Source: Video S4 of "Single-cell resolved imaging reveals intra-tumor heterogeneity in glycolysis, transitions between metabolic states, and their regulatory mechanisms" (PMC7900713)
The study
The authors use fluorescent biosensors, in culture and in mouse tumours, to follow the metabolic state of single breast cancer cells and test what regulates it.

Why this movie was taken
It applies a glucose wash-out/wash-in test to a scratch assay, in which a confluent monolayer is scratched to create free space. Human MCF-7 breast cancer cells stably express a glucose FRET biosensor based on the bacterial MglB protein. Single panel, confocal; colour shows the FRET ratio (sensitised emission over eCFP donor), scale 0.1 (black/blue) to 3.0 (red); a higher ratio reports more intracellular glucose. The dark cell-free area at left is presumably the scratch (not labelled). Medium: 25 mM glucose from 0 to 10 min, 0 mM from 10 to 40 min, 25 mM again from 40 min. One image every 30 s; printed clock (read as min:s) runs 00:00 to 100:30. Scale bar 100 µm according to the video legend. Time between scratching and filming is not stated.

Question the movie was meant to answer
How does the glucose signal of individual cells respond when external glucose is removed and returned, how fast, and does the response depend on position relative to the scratch?

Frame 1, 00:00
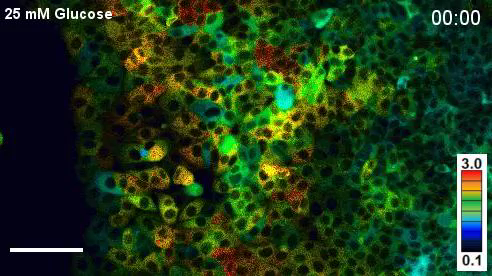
These MCF-7 cells, a luminal breast cancer line, form an epithelial sheet ending at what is presumably the scratch. Glucose normally enters such cells down its gradient through GLUT carriers, mainly GLUT1 in many cancer lines, and hexokinase then traps it as glucose-6-phosphate. Free cytosolic glucose is therefore a balance between entry and phosphorylation, and this is what the MglB sensor reports when glucose binding changes energy transfer from eCFP. The sensor fills the cytoplasm and is largely absent from the nuclei, which appear as dark ovals. Removing external glucose should stop net entry and let consumption and efflux drain the pool; returning it tests refilling.

At 25 mM, before any challenge, the sheet is already uneven. Many cells in a broad zone behind the free edge hold high ratios, while cells deep in the monolayer mostly read lower. The gradient is not simple: some cells at the margin itself are low, and high and low cells touch each other mid-sheet. Since neighbours share the same medium, they probably differ in transport or glycolytic rate, although sensor expression and noise in dim cells could contribute. A few bright, rounded cells may be dividing or detaching. A resting ratio alone cannot separate fast uptake from slow consumption.

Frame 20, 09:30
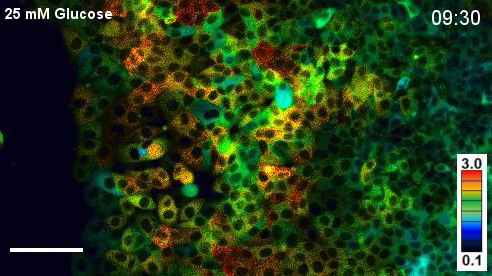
The sheet stays close to a steady state in 25 mM glucose, with each cell's entry and phosphorylation nearly balanced. The same cells remain high or low from start to end: high cells behind the margin and mid-sheet still touch low neighbours, and the deep monolayer still reads mostly lower. This persistence makes pixel noise a poor explanation for the mosaic and favours lasting differences between cells, although sensor expression could still contribute.

On top of this, many already-high cells behind the edge and in the mid-sheet clusters drift gradually upward, while most low cells change little. Free glucose may still be rising slightly as these cells adjust to the imaging medium, but donor bleaching or a small focus shift could produce the same drift, so the baseline is not perfectly flat. The free edge does not visibly advance. One bright, rounded mid-sheet cell appears smaller, perhaps because it is moving out of the focal plane.

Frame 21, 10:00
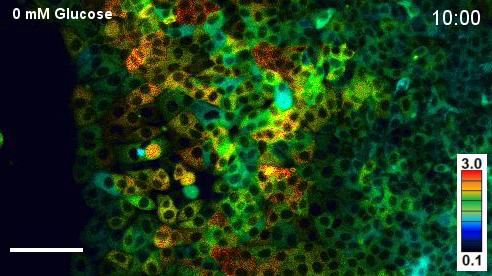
The cells are just beginning to lose free glucose as the medium switches to 0 mM. In this single 30 s step, many cells behind the free edge and around the mid-sheet gaps slip from high to intermediate ratios, and parts of the deep monolayer also read slightly lower. The downward shift reverses the slow baseline rise. With entry cut off, hexokinase keeps phosphorylating the remaining pool, and GLUT carriers, which work in both directions, can also let glucose leak out.

The fall is small and uneven. The hottest clusters at the top, mid-sheet and bottom stay high, and the mosaic of neighbours is largely preserved. Those cells may hold more glucose, consume it more slowly, or have a sensor still near saturation; the medium may also not be fully exchanged yet. Because the sheet shifts slightly, a focus change could contribute, so one frame cannot yet rank rates by distance from the scratch. A continued fall would confirm depletion.

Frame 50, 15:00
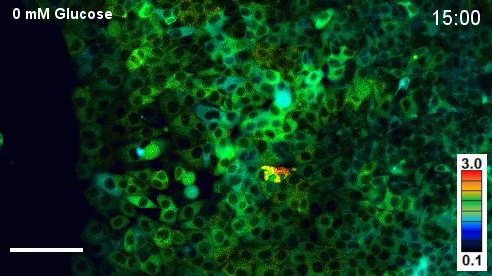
The cells have lost much of their free glucose, and the first part goes fast: by the printed clock, the zone behind the free edge and the mid-sheet clusters take their steepest fall by 10:30, and after 12:30 decline only slowly to intermediate ratios at 15:00. Cell outlines and nuclei stay in place, so a focus shift cannot explain a fall this broad. Phosphorylation by hexokinase and efflux through GLUT carriers probably both drain the pool; the ratio cannot separate them.

Cells that started high fall furthest, while the far deep monolayer hardly changes between 10:00 and 15:00, so the former mosaic largely flattens. Much of it therefore reflected real differences in free glucose rather than sensor expression. The low deep cells may be near their floor, or may simply drain more slowly; most of the sheet is still at intermediate ratios, so it need not be empty. The hottest clusters mostly collapse too, which weakens the earlier idea that they consume slowly, although faint higher signal lingers in the upper mid-sheet cluster. One irregular mid-sheet patch stays high, and a bright rounded cell stays low; these are probably damaged cells or unresponsive sensor.

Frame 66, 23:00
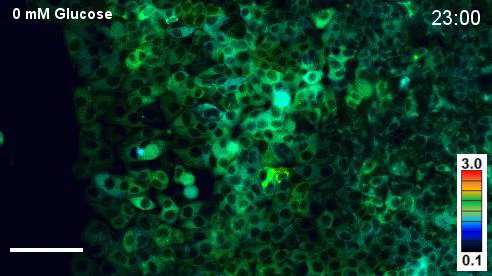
The cells are in a slow second phase of depletion: the ratio slides down between 15:00 and 23:00, without a second sharp fall. The zone behind the free edge and the mid-sheet clusters lose most of their remaining intermediate signal, and the lingering signal in the upper mid-sheet cluster fades. The deep monolayer, which hardly moved from 10:00 to 15:00, now falls as well. Its cells therefore still held glucose and had not reached a floor; they probably drain later because transport or consumption is slower there, or because glucose leaves the dense layer slowly. Hexokinase has a high affinity for glucose, so it can probably keep phosphorylating what little is left. A slow pH effect on the sensor or acceptor bleaching could also contribute, although the upward baseline drift argues against bleaching alone.

The irregular mid-sheet patch falls steadily from near the top of the scale to intermediate, so my earlier reading of it as unresponsive was wrong; it responds late, or its sensor had been saturated. Position differences are now small. The free edge does not visibly advance.

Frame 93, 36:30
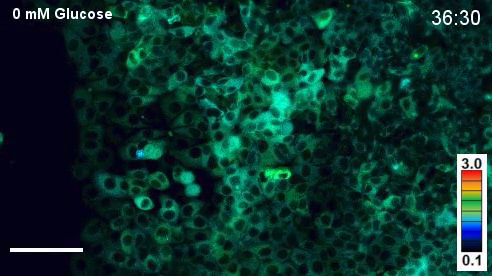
The cells are close to empty: the ratio keeps sliding slowly after 23:00 and is nearly level by 36:30, with no sharp step, from the margin through to the deep monolayer. Many formerly high cells behind the free edge now read about as low as the deep cells, so little of the positional gradient remains. Cells that still read highest at 23:00 fall most and those already low fall least, so the sheet converges on a common low level. That is what draining the last glucose toward a shared floor would produce, whereas a pH shift or acceptor bleaching alone would more likely move all cells together; both could still contribute. The refill should help separate depletion from sensor drift.

The irregular mid-sheet patch still has the highest ratio, though it falls further while contracting into a compact body. This suggests a stressed or dying cell, whose signal is a poor guide to normal glucose handling. Elsewhere the sheet stays intact, without widespread rounding or visible advance of the free edge, so about 26 minutes without glucose causes no obvious collapse; other fuels probably sustain the cells.

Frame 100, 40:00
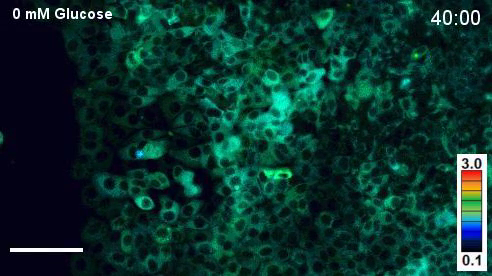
The cells have now settled at a low free-glucose level: the slow slide seen up to 36:30 has nearly stopped, and from the margin to the deep monolayer no clear change in ratio exceeds frame-to-frame variation. No group of cells recovers on its own, so internal stores are not visibly restoring the free pool. That fits most non-liver cells, which lack much glucose-6-phosphatase and so release little free glucose from glycogen. This plateau is the baseline for judging the refill, although the ratio cannot prove that the pool is truly zero.

In the gap behind the margin, two neighbouring rounded cells become more angular and look more closely joined. They may be sisters re-spreading after division, but no division is seen here, and simple adhesion between neighbours is also possible. Their ratio barely changes, so this is probably a shape change rather than a glucose response. The irregular mid-sheet patch remains the exception, still well above its neighbours.

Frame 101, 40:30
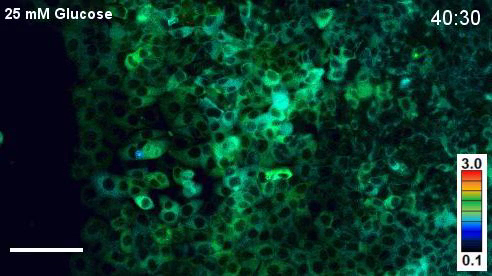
The cells begin refilling with free glucose within one 30 s step of its return. From the free edge through the mid-sheet, many shift from low to slightly higher ratios, reversing the plateau. With 25 mM outside and little inside, GLUT carriers now run steeply inward, and entry probably outpaces phosphorylation by hexokinase, so the free pool rises. This quick reversal shows that the sensor still works and that bleaching alone cannot explain the earlier fall, although the slow late slide could still include some drift.

The response is uneven. Within the upper mid-sheet cluster, some cells rise clearly while the bright rounded cell touching them stays low, and much of the deep monolayer barely changes. Neighbours probably meet the medium at about the same time, so transport or consumption likely differs between them; slower glucose delivery could still delay the deep region. Most ratios remain far below the starting level, and the sheet shifts slightly in focus, so it is too early to rank rates by distance from the scratch.

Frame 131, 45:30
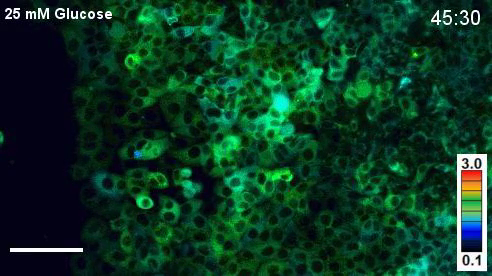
The cells keep refilling in a slow climb: from 40:30 to 45:30 the ratio rises modestly across the whole sheet, including the deep monolayer, which barely moved in the first step after glucose returned. For the formerly high cells this is far slower than their first sharp fall. Slow medium exchange could hold back the refill. Another possibility is that starvation lowered glucose-6-phosphate, releasing hexokinase from product inhibition, so that entering glucose is phosphorylated before it can accumulate. The movie cannot separate these, and sensor drift may also keep the ratio low.

The far deep cells now gain at least as much as cells behind the free edge. They had little glucose before washout, so they are already roughly halfway back to their own starting level, whereas the formerly high cells are still near their floor and the original gradient has not returned. In the upper mid-sheet cluster many cells rise while the bright rounded cell beside them stays low, so it probably handles glucose abnormally or has an unresponsive sensor. Focus shifts may affect small differences. One isolated cell in the gap continues to round up, but no division is visible.

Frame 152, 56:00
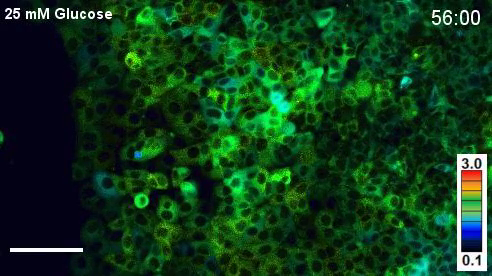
The cells keep rebuilding free glucose, in a steady climb from 45:30 to 56:00 without a sharp step, so entry still slightly exceeds phosphorylation 16 minutes after glucose returned. The rise runs through the whole sheet, from the zone behind the free edge to the deep monolayer. The formerly high cells remain far below their start, but many of the lowest deep cells pass their own pre-washout level at about 52:00 and keep rising. A refill to the old balance should stop there, so starvation or the fresh medium has probably raised transport or slowed consumption in them, unless sensor drift carries the signal up. The zone behind the edge again reads higher than the deep monolayer, so the original gradient is partly returning.

The bright rounded cell in the upper mid-sheet cluster elongates by about 50:30 and then resolves into two touching rounded bodies, probably daughters of a division, although overlapping cells sliding apart would look similar. If so, its persistently low ratio may belong to mitosis rather than damage or a faulty sensor, as I suggested earlier.

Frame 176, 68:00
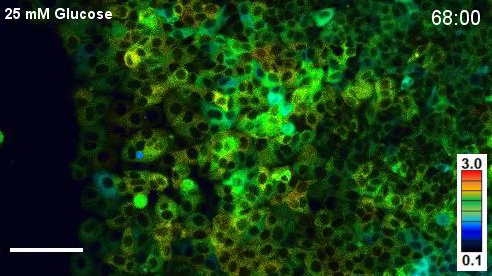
The cells are still accumulating free glucose 28 minutes after its return, with no plateau yet: ratios climb gradually from 56:00 to 68:00, reaching upper-intermediate levels in many cells behind the free edge, in the upper mid-sheet and in the lower sheet. The deep monolayer rises too. It still reads lower than the zone behind the edge, so the original mosaic is re-forming, but most deep cells now stand above their own pre-washout level while the formerly high cells are still below theirs. The refill therefore does not simply retrace the old balance. Slow metabolic readjustment, with more transport or less phosphorylation in the deep cells, is a likely reason; donor bleaching could add to the rise, as in the upward baseline drift.

The isolated rounded cell in the gap loses its dark nucleus between 58:00 and 62:00, and sensor fills its whole profile. This probably marks nuclear envelope breakdown at mitotic entry, although a focus shift across the cell could look similar. Its ratio resembles its neighbours', whereas the probable daughters in the upper cluster stay low, so mitosis alone now seems a weaker explanation for their low ratio than I suggested.

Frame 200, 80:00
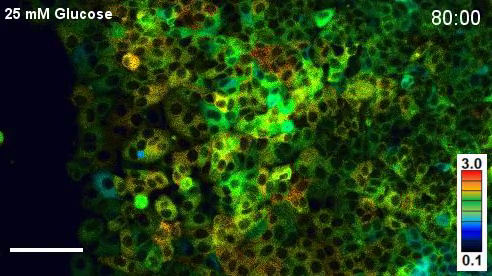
The cells are still building up free glucose 40 minutes after its return: the ratio rises gradually from 68:00 to 80:00, with no step. Cells behind the free edge and in the lower sheet move further up the scale, and small groups at the top and mid-sheet approach its upper end. Many margin cells and much of the upper deep monolayer rise more slowly, so the mosaic sharpens, although most deep cells already exceed their pre-washout level. Transport capacity or hexokinase flux probably differs between neighbours. Even the low-ratio rounded cells in the upper mid-sheet cluster edge upward, which weakens my idea of an unresponsive sensor. However, a rise shared this widely could also include donor bleaching.

The isolated rounded cell in the gap stays round and undivided, compatible with ongoing mitosis. Its ratio now lags behind many neighbours. By contrast, a high-ratio cell behind the upper margin becomes more compact while its nucleus, still faintly visible at 80:00, looks smaller and dimmer; it is probably rounding or tilting in the focal plane, and nothing shows mitotic entry.

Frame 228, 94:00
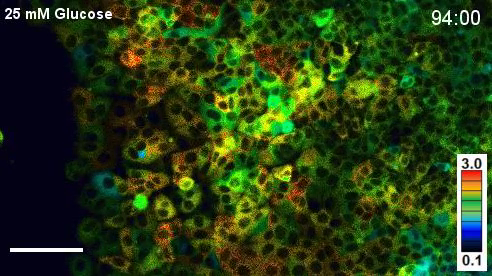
The cells go on accumulating free glucose, and by 94:00, 54 minutes after its return, the sheet as a whole is back at or above its pre-washout level. Behind the free edge, in the lower sheet and in several mid-sheet groups the ratio rises smoothly from 80:00, and more cells reach the upper end of the scale. Many margin cells, by contrast, level off near their starting ratio, and the upper deep monolayer levels off well above its own. The widening spread suggests that cells with high transport relative to phosphorylation gain most, as in the pre-challenge mosaic. A pool set only by GLUT entry and hexokinase should have settled earlier, so slow metabolic readjustment probably continues in the rising cells. Donor bleaching would also raise the ratio, though the cells that have levelled off argue against one uniform drift.

The isolated rounded cell in the gap is still round, undivided and almost unchanged in ratio, over 30 minutes after its nucleus disappeared; this fits a long mitosis, but arrest or detachment is possible. The compact cell behind the upper margin climbs close to the top of the scale without dividing, and its dark nucleus is clear again by about 90:00, which argues against mitosis.

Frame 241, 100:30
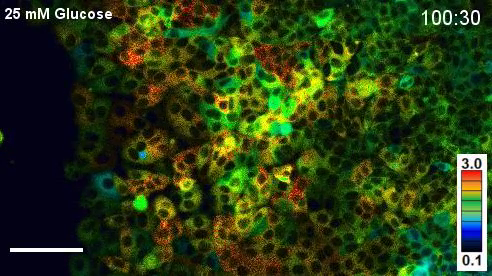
The formerly high cells are still gaining a little free glucose when the movie ends, 60 minutes after its return. From 94:00 to 100:30 the ratio edges up behind the free edge, around the mid-sheet gaps and in the lower sheet. Most margin cells and the upper deep monolayer hardly change, so no shared plateau is reached. The first loss took minutes, but refilling the formerly high cells takes most of an hour, probably because transport or hexokinase flux readjusts slowly, although medium exchange or donor bleaching could contribute.

The sheet does not end where it began. Cells behind the margin finish near their starting ratio, while most deep cells finish above theirs, so the mosaic returns with its order largely kept but its contrast reduced. Position matters, but not as a simple gradient from the scratch: a broad zone behind the margin swings most, and neighbours within it still differ. The ratio cannot say whether those cells import more glucose or consume less.

The isolated rounded cell in the gap remains undivided about 40 minutes after its nucleus disappeared, so its mitosis stays unproven. A small round cell nearby flattens against its neighbour, probably by adhesion or re-spreading, and the free edge shows no clear advance.

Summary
MCF-7 cells hold a pool of free glucose set by GLUT-carried entry, hexokinase phosphorylation and efflux. In 25 mM glucose, a broad zone behind the free edge and several mid-sheet clusters start high, while many margin cells and the deep monolayer are lower, and the high cells drift slightly upward. Washout at 10:00 cuts off entry, and probably phosphorylation and efflux drain the pool in two phases. The formerly high cells fall sharply, by about half of their eventual change on the display scale at 12:30; a slow decline then brings the whole sheet to a common low level by about 36:30 to 40:00. Far deep cells lose most of theirs only after 15:00. The mosaic flattens, so much of it was free glucose rather than sensor expression. Glucose return raises the ratio within one printed 30 s step at 40:30, and a long climb follows. Formerly high cells regain their starting level only near the end, but most deep cells pass theirs between about 50:00 and 70:00 and finish above it. Metabolic readjustment, medium exchange or donor bleaching could shape this climb. The sheet stays intact and the free edge shows no clear advance.

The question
The movie answers this partly. Removal lowers the ratio in most cells: fast at first in cells that started high (10:00 to 12:30), then slowly everywhere (15:00 to 36:30). Return reverses it at once, but half-refill takes about 5 minutes in the lowest cells and about 20 in the highest. The picture is held still at both medium changes, so the fast steps rest on the printed clock. Position matters: the zone behind the margin and mid-sheet clusters swing most, and the far deep monolayer swings less, falls later and overshoots its start. This is not a simple gradient, because neighbours differ and many cells at the margin itself are low. The movie cannot show that the scratch causes the pattern, although in the authors' longer scratch movie high ratios come to line the free edges while the interior turns low. It cannot separate uptake from consumption, and it has no unscratched, constant-glucose or glucose-insensitive sensor control.

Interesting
1. Several of the same clusters are high at 00:00, flattened by 40:30 and high again at 100:30. Cells may keep lasting settings of transport or hexokinase flux. I am fairly confident of the pattern, not its cause. Test: repeat washouts with tracking, then stain the same cells for GLUT1 and hexokinase 2.

2. Most deep cells end above their pre-washout level, whereas cells that started high do not clearly exceed theirs. In the authors' sub-confluent movie with the same schedule, low cells stay low after glucose returns, so a drift common to all such recordings is a poor explanation. Starvation or fresh medium may have raised transport or lowered consumption in dense cells. The overshoot is clear, its cause uncertain. Test: swap medium with and without removing glucose, using a glucose-insensitive sensor as control.

3. The irregular mid-sheet patch is still near the top of the scale at 15:00, falls late, then rises again by 100:30. That recovery weakens my dying-cell reading; it may drain slowly or have a saturated sensor. Low-ratio rounded bodies in the upper mid-sheet cluster include probable daughters, and the isolated rounded cell lags from 80:00, so division may also alter glucose balance, with low confidence. Test: combine viability dye, a chromatin marker, sensor calibration and GLUT inhibition.

